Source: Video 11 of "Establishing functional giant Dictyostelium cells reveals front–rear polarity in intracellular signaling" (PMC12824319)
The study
The authors enlarge cells of the social amoeba Dictyostelium discoideum by partly blocking cytokinesis (10 µM blebbistatin plus shaking culture), giving multinucleated cells, and image signalling inside single starved cells.

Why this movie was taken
It appears to belong to the experiments in which a glass needle on a micromanipulator delivers 10 µM cAMP locally, about 8 h after starvation began. Its full caption was not available; it is probably the single-cell view after the needle was moved. Giant wild-type (AX2) cells express Flamindo2-RFP: Flamindo2 dims when cAMP rises, RFP does not respond. Left: the cell as an RFP/Flamindo2 ratio in false colour; a higher ratio means more cAMP, but the colour key is not shown. Right: cell outlines accumulated over time, apparently from purple/blue (early) to red (late). Confocal, 40× objective, 5 s intervals, clock 0 to 900 s. Scale bar unlabelled, probably 50 µm. No needle is visible in the first or last frame.

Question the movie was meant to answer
Where and when does cAMP change inside the cell, and how does this relate to the stimulus and the cell's movement?

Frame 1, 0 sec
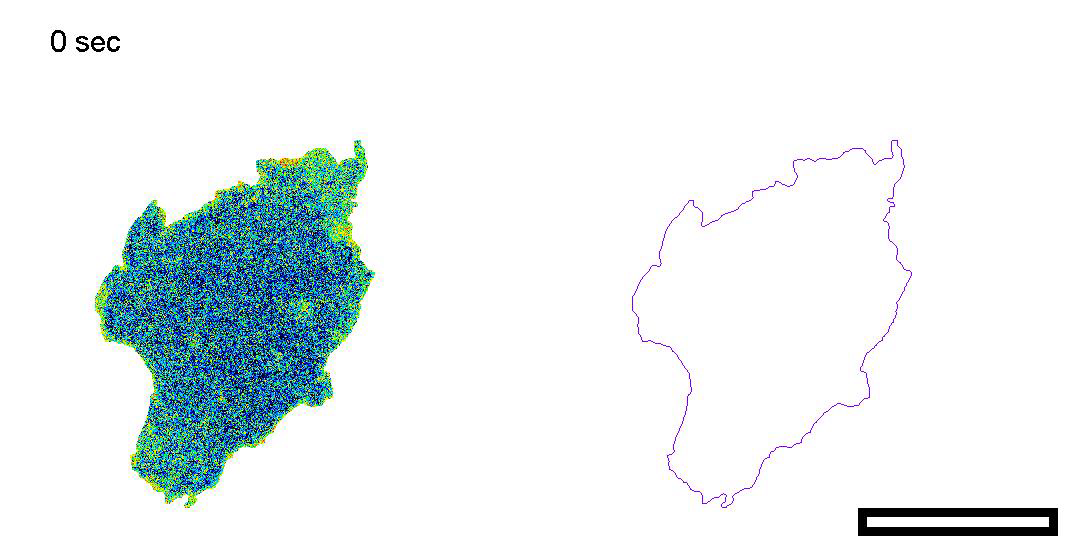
A starved Dictyostelium cell normally uses cAMP both as an attractant and as a relayed signal. From other work, extracellular cAMP binds the receptor cAR1, which works through G proteins and Ras/PI3K to drive actin protrusion toward the source and to activate the adenylyl cyclase ACA. The cAMP made inside acts on PKA and is also secreted to excite neighbours, then RegA and receptor adaptation end the pulse. In an ordinary cell about 10 µm long, diffusion evens out cytosolic cAMP within a second or so. This multinucleated giant is roughly 100 µm long if the bar is 50 µm, so diffusion across it should take tens of seconds, and a local rise could persist or travel as a wave. A wider view of the same recording (Supplementary Video 10) marks the needle tip roughly 25 µm beyond the cell's upper-right end, with other cells close by, though it does not show when cAMP is released. The experiment asks whether cAMP rises locally, and whether movement follows.

The cell now appears to be at rest for cAMP: the Flamindo2 ratio is fairly uniform and apparently low through the broad central cytoplasm, with no front crossing it. Ratios are higher in the lobes at both ends and along the edge, but thin, dim margins make ratios unreliable, so I would not call these local cAMP production. Several lobes and small projections share the periphery, so no single leading edge clearly dominates, and one outline cannot reveal direction.

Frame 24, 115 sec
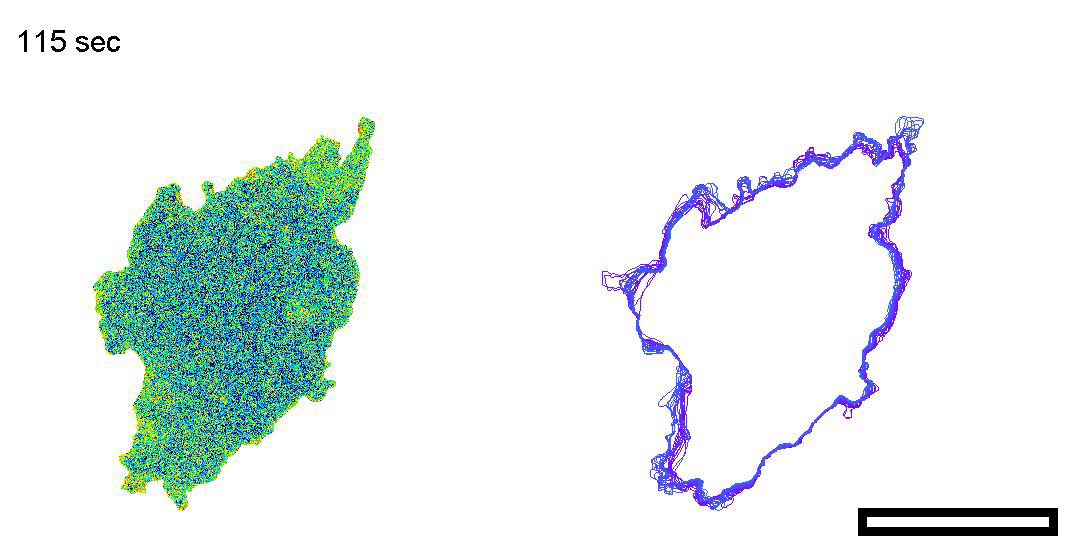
The cell shows no cAMP response of its own yet. Its Flamindo2 ratio rises over the first 40 s, dips near 60 s and then climbs through the central cytoplasm to 115 s, without a front. In the wider view of the same recording, separate giant cells across the field follow the same rise, dip and climb almost frame by frame. A secreted wave would reach them one after another, so this shared change is most simply imaging drift: Flamindo2 bleaching faster than RFP, with small changes in illumination or focus. It does not show ACA outpacing RegA in this cell, although a small cAMP change could hide beneath it. The higher readings in the upper-right and lower-left ends sit in thin, ragged cytoplasm.

Actin-driven protrusion remains mostly uncoordinated. Small projections form along the upper and lower-left margins, while the lower-right edge barely moves. A flap at the left flank comes and goes between successive frames, so it is probably thin cytoplasm, or a touching neighbour, near the detection limit rather than a lobe that grew and withdrew. The clearest true extension is the upper-right tip, which lengthens by about 5 µm between 60 and 115 s toward the needle side. The cell's centre does not move, so it is exploring rather than migrating.

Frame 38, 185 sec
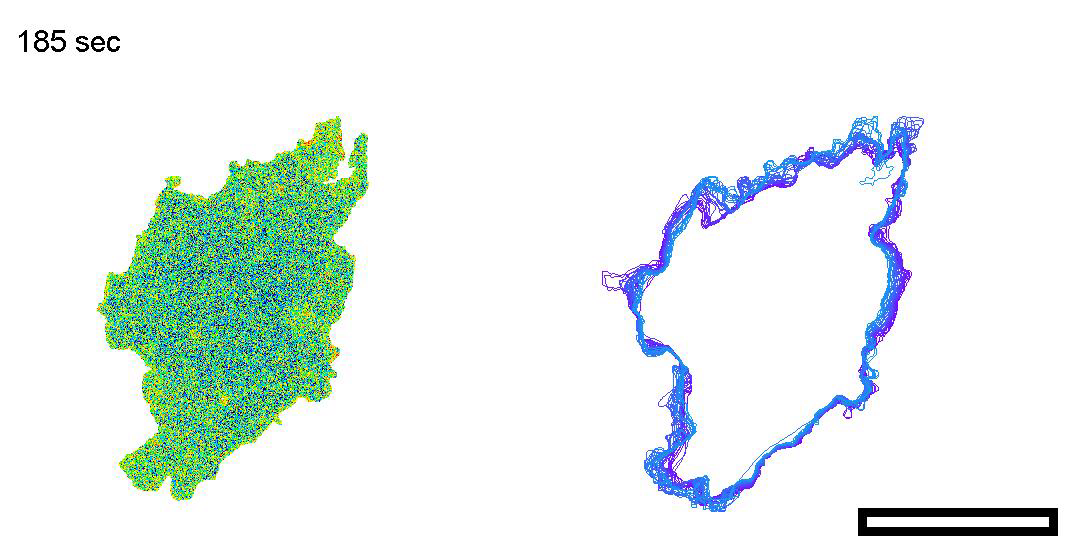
The cell still gives no cAMP signal that separates it from its neighbours. The Flamindo2 ratio rises little from 115 to 150 s and then steps up through the central cytoplasm between 160 and 180 s, with no front. Giant cells elsewhere in the wider view rise over the same seconds by a similar amount, so the step is again mostly shared imaging drift and not good evidence that ACA has switched on over this cell's membrane. The two ends stay highest. The upper-right lobe remains well above the body, but its thin, forked cytoplasm could account for that.

Actin remodelling slightly favours the upper side. The upper margin advances and a lobe beside the old upper-right tip extends, leaving a cleft between them, while the right flank draws in. The lower-left concavity also fills, so polarity remains divided and the cell's centre moves by only about a micrometre.

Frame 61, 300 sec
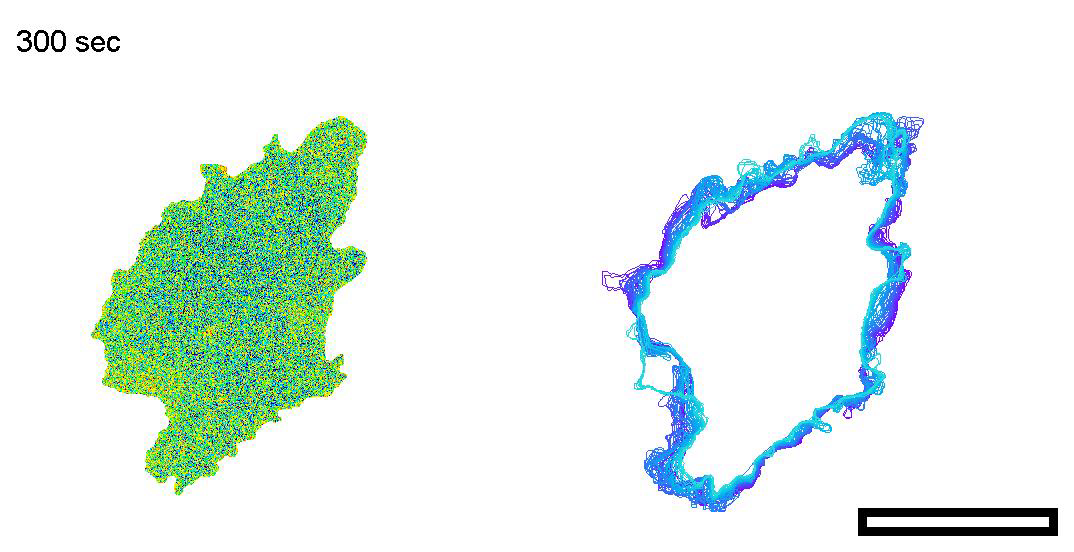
The cell holds its highest cAMP reading in the upper-right lobe, the part nearest the needle, and then loses it there. The Flamindo2 ratio in this lobe climbs to a maximum around 225 s and falls steadily by 300 s, leaving only a small excess over the body. The lobe's fall runs against the body's slow upward trend, so local cAMP may have risen and been cleared by RegA. The lobe also fuses from two thin prongs into one rounded mass, however, and thicker cytoplasm could lower the reading too. No front travels from it into the body. The body's own small rise between 240 and 280 s is shared by other cells in the wider view, so I would not read it as cAMP.

A broad patch at the lower-left flank also reads high, but it enters the outline in a single 5 s step near 265 s. The wider view already shows cytoplasm there about 40 s earlier, so this is a thin sheet crossing the detection limit, not fast protrusion or proven local synthesis. Elsewhere actin and tension reshape the cell slowly: the right flank draws inward between two retained projections, probably adhesion points resisting cortical tension, and the lower end begins to withdraw. The cell's centre hardly moves.

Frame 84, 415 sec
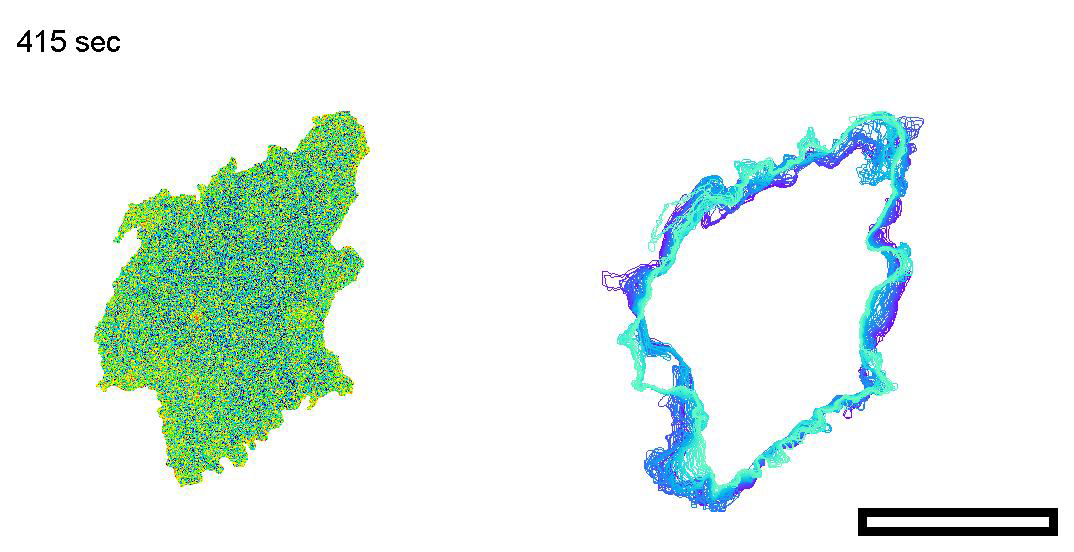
The cell settles to a nearly even cytosolic cAMP reading, with no pulse or travelling front. The upper-right lobe's excess fades almost to the level of the body by about 345 to 360 s, so whatever raised it has ended or the lobe has thickened. The body's Flamindo2 ratio eases slightly around 340 s and then holds. Other cells in the wider view ease slightly too, so this need not be RegA catching up with ACA. The lower-left lobe stays higher, which fits the thin sheet there, because small-molecule diffusion should even out a lobe this size within seconds. A small patch beside the right flank also stays higher, but it has been there since the start and is probably a fixed structure or a thin spot.

A hooked upper-left lobe is outlined at 380, 390 and 415 s but is missing in the frames between. The wider view shows a thin strand lying against that margin throughout, possibly a neighbour, so the cell is not rapidly extending a new lobe there. Real remodelling is modest: the end lobe loses its left bulge as the lower end keeps withdrawing, and the lower-right margin sprouts small projections. Polarity remains divided and the cell's centre barely moves.

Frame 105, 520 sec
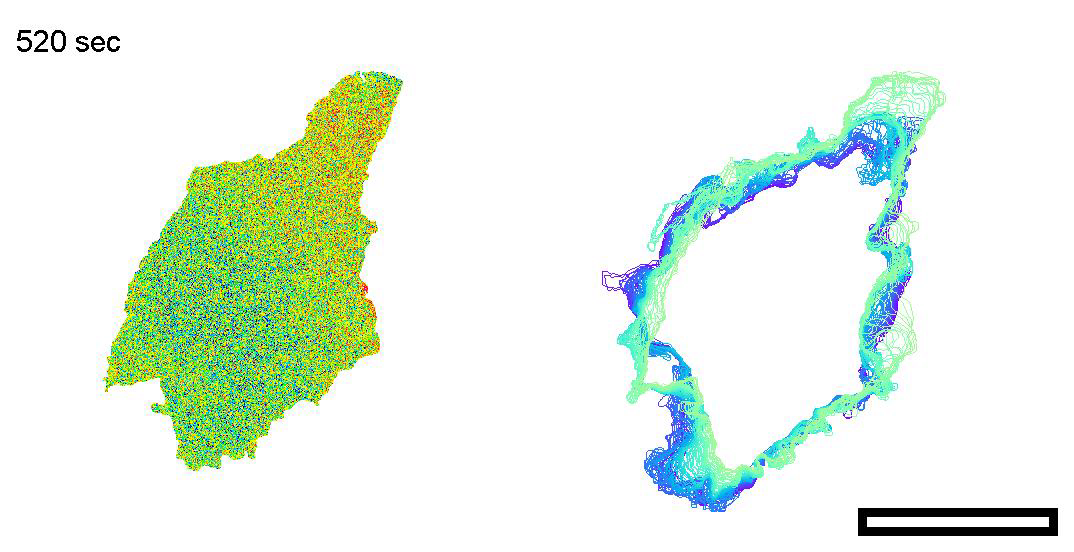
The cell now polarises toward its upper-right end, with a cAMP rise that starts there and spreads backward. The wider view places the needle tip just beyond this lobe. The lobe's tip begins to advance and its Flamindo2 ratio begins to climb together, within about 10 s of each other from 415 s. The rise fills the lobe by 470 s, reaches its base by about 485 to 490 s and takes in much of the right flank by 500 to 520 s. The left and lower body rise only modestly, from about 490 s. Other cells share little of this pulse's size, and it includes broad cytoplasm, so neither imaging drift nor thin margins explain it. The graded edge fits local ACA synthesis with diffusion and RegA breakdown. High patches appear in the right-flank lobes as early as 485 s, and cells beside the needle brighten at about 500 s, so extracellular cAMP, from the needle or relayed by neighbours, is probably also switching on ACA along that side.

Movement follows the same axis. The lobe extends about 14 µm, most of it by 485 s, the right-flank lobes grow and merge, and the left flank draws in, probably by myosin II contraction. The cell's centre moves toward the needle at nearly 4 µm/min, against less than 0.5 µm/min before. Protrusion and local cAMP start too close together to say which leads; both may follow cAR1 stimulation at this end.

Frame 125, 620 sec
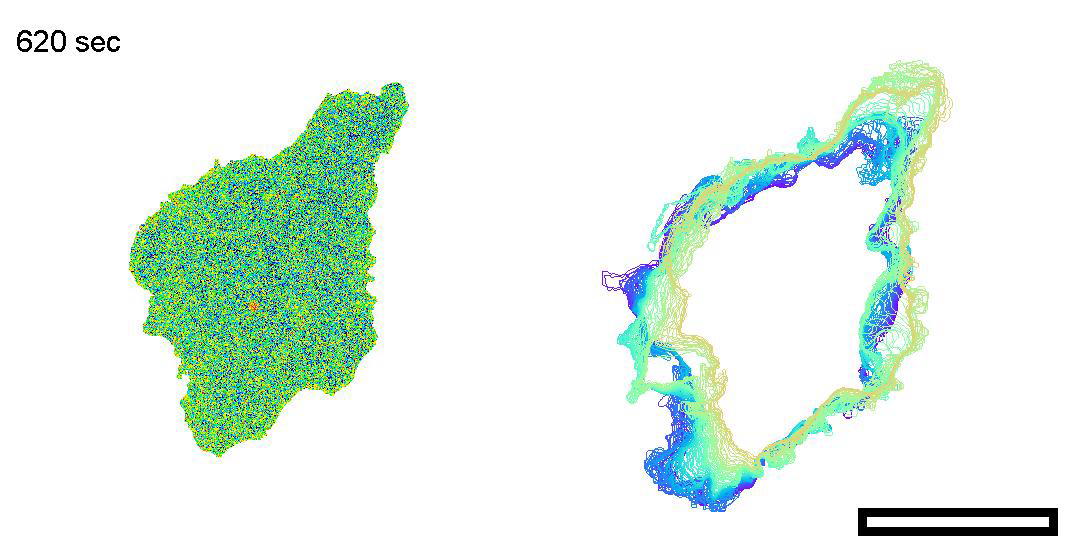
The cell ends the directional cAMP pulse, and it shuts off first where it began. The lobe's extreme tip starts to drop at about 520 to 525 s while the lobe and right flank are still near their maximum. The lobe and its base fall from about 550 s, and the lower right corner, which the pulse had reached last, stays raised until about 565 s and falls after it. The pulse is largely over by 585 to 600 s, having lasted roughly two and a half minutes in the lobe, and it raised the lower-left body only modestly. By 600 to 620 s the upper-right lobe reads as low as or lower than the body. Diffusion alone would level the gradient but not invert it, so ACA there has probably adapted, or its stimulus has fallen, while RegA keeps degrading cAMP. The lobe's low ratio also shows that its earlier high signal was not just thinness. In the wider view, cells on the far side of the needle and to the left brighten between about 540 and 585 s, so a relayed wave is probably passing outward through the group.

The lobe no longer advances: its tip splits by 555 s and narrows, and the right-flank lobes draw back. The lower-left corner retracts, probably by myosin II, so the centre still moves toward the needle side at about 2.4 µm/min, while the upper-left shoulder rounds outward.

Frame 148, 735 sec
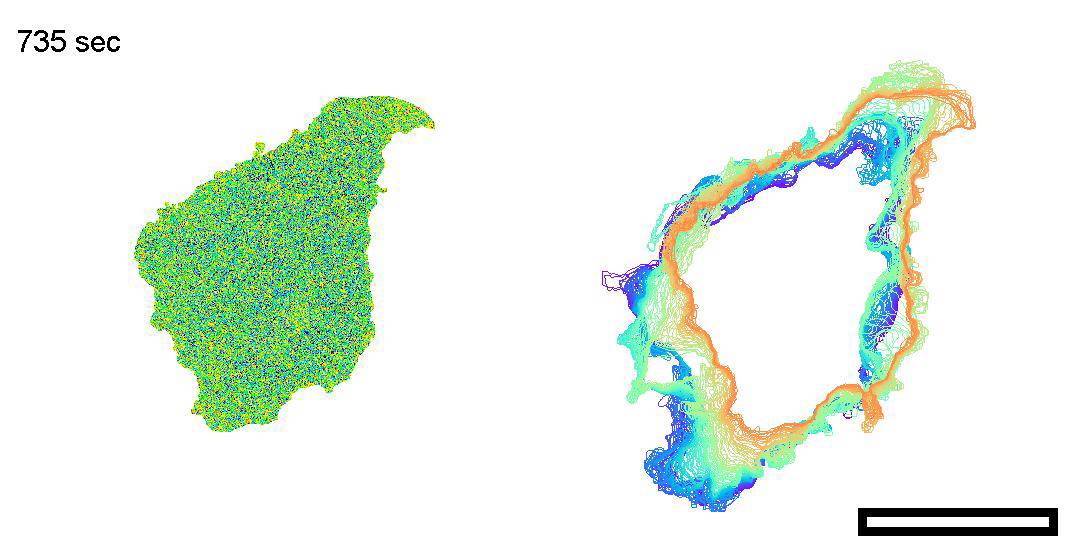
The cell stays close to its resting cAMP level after the directional pulse, with no second travelling wave. The Flamindo2 ratio through the body remains low until about 660 s and creeps up slightly by 695 s. That change is barely distinguishable from the slow drift seen in other cells of the wider view, so it is weak evidence for ACA becoming active again. The clearer change is local: the upper-right lobe, among the lowest regions at 620 s, rises just above the body by 705 s and is distinctly higher at 735 s. ACA there has perhaps begun to escape adaptation beside the needle, although the tapering tip may exaggerate the difference. I see no rise spreading backward from it yet.

Actin protrusion resumes at that lobe before its cAMP reading rises: the tip turns outward by 660 s and bends into a hook by 735 s, without coming closer to the needle. The lower end meanwhile draws up and the upper-left shoulder flattens, probably through myosin II contraction, so the cell still creeps toward the upper right at about 1 µm/min. Small flank projections and a thin strand at the lower-right margin come and go. The cell has thus kept, or re-established, its upper-right front without needing high cAMP throughout the body.

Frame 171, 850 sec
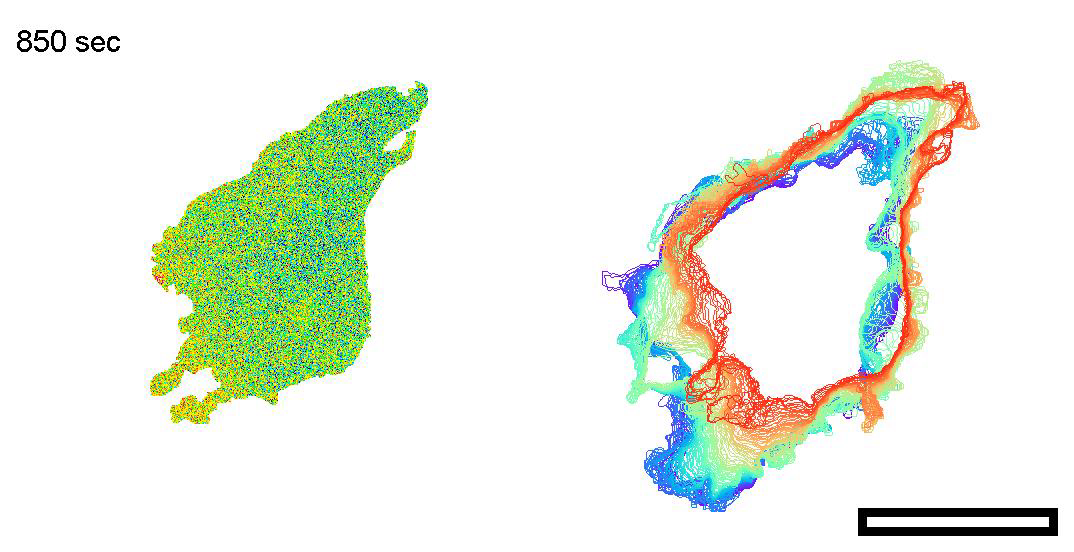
The cell shifts its cAMP activity to the side opposite the earlier pulse, probably because a signal now reaches it from that side. The upper-right lobe keeps its small excess until about 765 s and loses it by 780 s without spreading a second wave. Much of the body then rises from 800 to 840 s, beyond anything shared with most other cells. By 850 s the left flank and lower-left end are clearly highest, while the right flank and upper-right lobe are lower. In the wider view, a large cell farther left brightens from about 755 s and the cells against the giant's left side from about 810 s, just before the giant's own left cytoplasm. That order fits a relayed extracellular cAMP wave arriving from the left and switching on ACA there. The right side may lag because it lies farther from this wave, because it is less excitable after its earlier pulse, or both. The left rise extends into broad cytoplasm, so thin edges cannot explain all of it.

Feet are outlined at the lower-left end from 785 s but vanish and return between frames, and the wider view shows thin material there beforehand. They are probably thin sheets, adherent remnants or touching neighbours at the detection limit rather than new protrusions. The upper-right lobe splits, weakening my claim of a sustained front there.

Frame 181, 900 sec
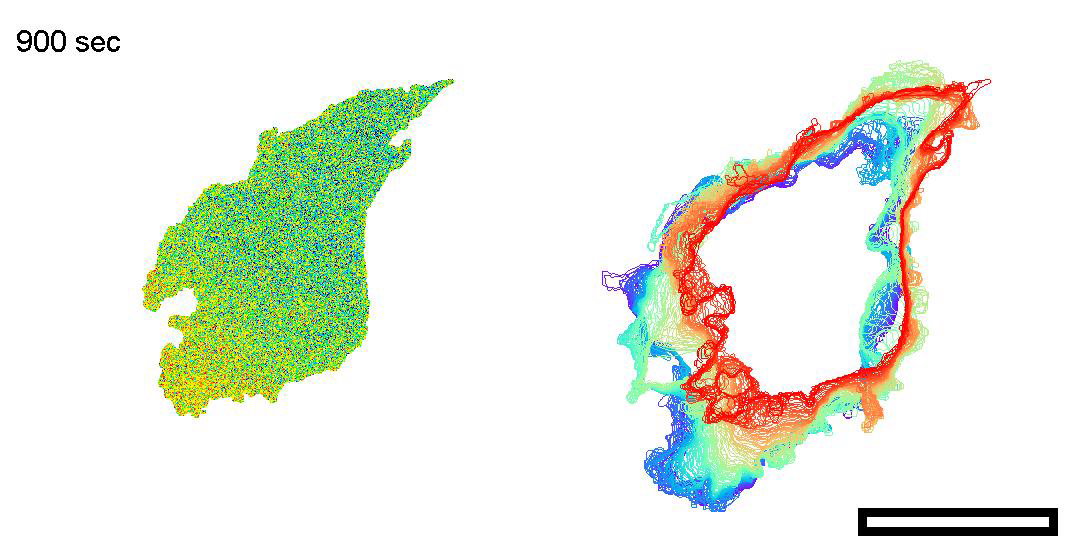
The cell keeps its cAMP highest at the lower-left end, without relaying it across the body. The Flamindo2 ratio there strengthens between 865 and 885 s and reaches into neighbouring cytoplasm. By 900 s the excess has shrunk back toward the corner, while the right side and upper-right lobe stay low. Diffusion should blur such a gradient within tens of seconds, so ACA probably remains active locally while RegA limits the spread. Thin cytoplasm may exaggerate the corner itself. In the wider view, the cells touching this side stay bright through about 875 s, while the large cell farther left has already faded. The high end is therefore probably being excited by a relayed wave passing from left to right, and need not be a cAMP-making rear set up by the cell alone.

The lower-left feet join, separate and rejoin from frame to frame, which fits one thin sheet crossing the detection limit. The upper-right tip sharpens into a spike by 900 s, perhaps a filopodium or a retraction fibre.

Over the whole movie, the lower-left end has withdrawn by about 20 µm and the upper-right has extended by a similar distance, toward the needle. Yet cAMP finishes highest at the withdrawn end, so high cAMP does not simply mark the front.

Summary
In starved Dictyostelium, receptor-stimulated ACA makes cAMP, RegA degrades it, and adaptation ends a pulse. Actin protrusion and probably myosin II contraction reshape the cell. This giant began with a low, fairly even Flamindo2 ratio and competing protrusions. Its ratio rose over the first 300 s, but separate cells across the wider view of the same recording (Supplementary Video 10) rose in the same way, so this is mostly imaging drift, probably bleaching. Only the upper-right lobe stood out, highest near 225 s and fading by 360 s. From about 415 to 430 s a directional rise began at the tip of that lobe as it started to lengthen. It reached the lobe base by 485 to 490 s and much of the right flank by 500 to 520 s. It fell first at the tip and was largely over by 585 to 600 s. The lobe showed a small local excess at 735 to 765 s. From 800 s the body rose again, and by 850 s the left and lower-left were highest. Overall the lower-left end withdrew and the upper-right extended.

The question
The movie answers much of this when read with the wider view. Where and when: cAMP can differ across one cytoplasm, rising from the upper-right at 415 to 520 s, slightly inverting by 600 to 620 s, and peaking at the lower-left at 850 to 900 s. The stimulus: the wider view marks the needle tip just beyond the upper-right lobe, so the first pulse began at the end facing it. The marker is present throughout, so it does not show when cAMP was released or why the cell waited until 415 s. Movement: the cell's centre moved less than 0.5 µm/min before the pulse, nearly 4 µm/min toward the needle during its rise, then progressively slower. Lobe extension and local cAMP began together within about 10 s, so neither is shown to cause the other. High cAMP does not always mark the front, since the final maximum sat at the withdrawn end.

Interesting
First, the directional rise took about 90 s to cover roughly 70 µm (if the bar is 50 µm), slower than free cAMP diffusion should need. Cells beside the needle, and then cells farther out, also brightened between about 500 and 585 s, so an outside gradient or relay between cells may set the pace. Confidence is moderate; uncaging cAMP inside cells lacking ACA would measure passive spread, and washing away extracellular cAMP would test relay.

Second, the second rise came from the left. A large cell farther left brightened from about 755 s, the giant's left neighbours from about 810 s, and then its own left side. A relayed wave is the simplest reading, so one giant may respond locally to two sources in turn. I am fairly confident of the order, less of the cause; repeating this with an isolated giant would test it.

Third, the pulse ended first where it began, and the later rise hardly entered that side. This suggests local adaptation or refractoriness within a shared cytoplasm, but distance from the second source could also explain it. In polarised normal-sized cells ACA is enriched at the rear (PMC5445419), which might favour the withdrawn end too. Confidence is low; paired local stimuli at varied intervals, and ACA-YFP with a cAMP reporter and a volume marker, would separate these.

